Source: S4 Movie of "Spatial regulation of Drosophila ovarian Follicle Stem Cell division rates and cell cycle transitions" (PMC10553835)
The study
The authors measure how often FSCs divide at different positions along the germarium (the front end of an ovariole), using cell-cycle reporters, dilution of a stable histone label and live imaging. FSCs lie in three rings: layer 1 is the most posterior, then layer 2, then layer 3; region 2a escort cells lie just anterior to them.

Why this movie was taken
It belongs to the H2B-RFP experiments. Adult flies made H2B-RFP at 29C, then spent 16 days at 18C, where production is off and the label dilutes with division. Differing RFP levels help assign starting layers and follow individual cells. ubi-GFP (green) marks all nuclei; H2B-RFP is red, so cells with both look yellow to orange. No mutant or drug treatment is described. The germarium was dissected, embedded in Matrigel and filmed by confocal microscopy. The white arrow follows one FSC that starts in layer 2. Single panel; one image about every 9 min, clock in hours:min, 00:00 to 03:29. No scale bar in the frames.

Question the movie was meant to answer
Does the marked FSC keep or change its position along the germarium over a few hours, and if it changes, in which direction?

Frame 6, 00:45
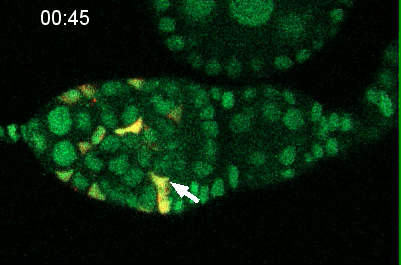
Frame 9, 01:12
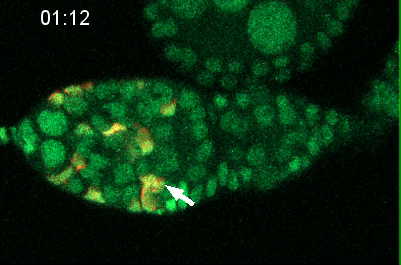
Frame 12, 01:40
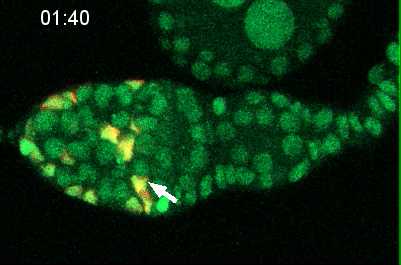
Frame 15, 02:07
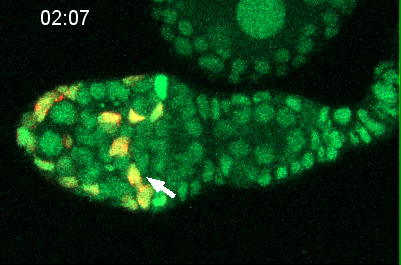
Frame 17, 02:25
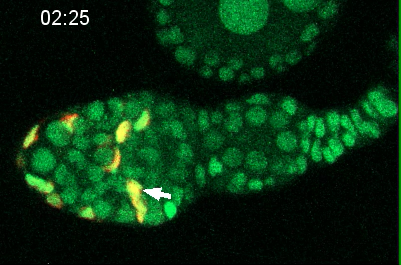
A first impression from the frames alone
The anterior gain may be partly inward travel along a slanted somatic sheet. Seen: the marked nucleus first slides inward (frames 4 to 6). From frame 16, and most clearly in frames 19, 23 and 24, the partner, the FSC and deeper RFP-retaining nuclei lie on one oblique line that leans anteriorly toward the interior. Inference: if this line is a real sheet of somatic cells between cysts, moving inward along it gives anterior displacement without leaving the sheet. The swap could therefore be a change of radial depth as well as, or instead of, a change of layer. The neighbour's arrival at the FSC's old wall place still supports a real exchange.

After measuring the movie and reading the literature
Stem cell's forward shift is partly inward
In this one fly-ovary movie the single followed stem-cell nucleus slides about 5 µm inward from the wall as it draws level with its neighbour, so part of its early forward shift fits travel along a slanted row of nuclei, but its later forward step is not explained by further inward travel.

A stem cell that moves forward in the germarium may be changing layer, or sliding inward over a curved surface. The decisive tests, depth through z and membrane or Fas3 borders, are absent, and one test I could run limits the idea. The conclusion concerns one cell in one movie.

Early on, the marked nucleus stands at the wall just behind an RFP-bright partner (4 of 4 frames 1-4). By 0:45 it is about 20 px, near 5 µm, inside the partner and almost level with it along the axis. It remains 12-28 px inward in all 19 later frames. The partner first closes on the green wall cell behind it, so a place swap is likely.

The partner and deeper RFP nuclei then form a row leaning anteriorly by 26 ± 4° (12 measured frames from frame 12), with a mirrored arm in frames 15-18. The fit is loose: the marked nucleus is within 3 px of the row in 7 of 17 frames, behind it in 8 and ahead in 2, and the slope was only 1-12° in frames 7-10.

Over the whole movie, inward travel at the late slope could supply 41% (26-60%) of the 24 px anterior gain. Splitting by time changes the picture. The first 13 px come with 19 px of inward movement, so slope could explain 4 to 9 px. The later 11 px come with only 0.6-6.8 px more inward movement, which predicts at most about 3 px. The first reader's 'partly' therefore holds for the early step and not for the later step that the paper calls region 2a. That step may be real anterior movement, the row tilting, or a changed plane.

The paper shows this cell in Fig 5H and describes only anterior movement. Its layer 3 call fits: the cell is level with the layer 3 reference then. Its S1 Fig shows fixed layers scored against a curved Fas3 border, with interior somatic nuclei on the front of the youngest cyst, so the geometry is already known to the authors. S2 Fig shows no movement.

In S5 the 'layer 3' cell starts 17 px inside the layer 2 cell and 3 px posterior to it, then ends 11 px nearer the wall and 13 px posterior (frame 7). S3 is mainly a front-back swap at the wall. Neither was tested for a slanted row.

Radial FSC movement was already stated (PMC7695452), and anterior moves without identity markers were already questioned (PMC6946398). What remains is a modest measurement on one cell.

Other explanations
(a) Genuine layer 2 to 3 to region 2a passage, as the paper says, 0.35. For: most late gain is not accounted for by inward travel, and M is 4-6 px ahead of the line in frames 21-22. Against: frames 23-24 return to the line; M never lies more than 3 px ahead of the flat RFP wall cell anterior to P (0 of 11 measured frames; 8 posterior, 3 level), though that cell's identity in changing planes is not certain.
(b) Section effect: plane or tilt changes make or exaggerate the line, 0.2. For: the slope changes from 1-12° to 20-32°. Against: the line recurs in many planes and has a mirror arm.
(c) Nucleus slides inside a cell that keeps wall contact. Nuclear labels cannot exclude it; it can coexist with any path.
(d) Pressure from a moving cyst pushes the nucleus. Cause untested.

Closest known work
Nearest opened: PMC10553835 (source): same cell and movie, AP reading only; its S1 Fig already shows somatic nuclei on the curved front of the cyst. PMC7695452 (opened, passages): FSCs exchange AP locations and show 'extensive radial movements tracked by live imaging', citing Reilein 2017; same kind of off-axis motion, though the context suggests around the circumference. PMC10283321 (opened, passages): FSCs in layers 1-2 described as radially equivalent and abutting the wall; here one tracked nucleus is off the wall. PMC6946398 (opened, passages): earlier anterior moves in live imaging lacked identity markers; same caution. PMC8536258 (opened, passages): pupal cells move in AP and around the circumference, and one cell group moved along a cyst to its anterior; close precedent in pupae. Left as new: only the measured split of inward and anterior movement for this one adult FSC. Reilein 2017 and Nystul & Spradling 2007 were not read, so precedence there is unknown.

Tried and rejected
My first reading, that the late 'region 2a' step is no more than slope-predicted inward travel, was withdrawn: position on the line at frames 23-24 agrees, but displacement by period does not. Automatic watershed of touching nuclei was unreliable (areas 12-1056 px, P wrong in frame 22). Wall slope from the outline varied -32 to +13° with plane. A green-channel search for cyst borders gave no clear sheet. A first crop of S3/S5 missed the cells, redone in a check. Literature searches did not return Reilein 2017 or Nystul & Spradling 2007.

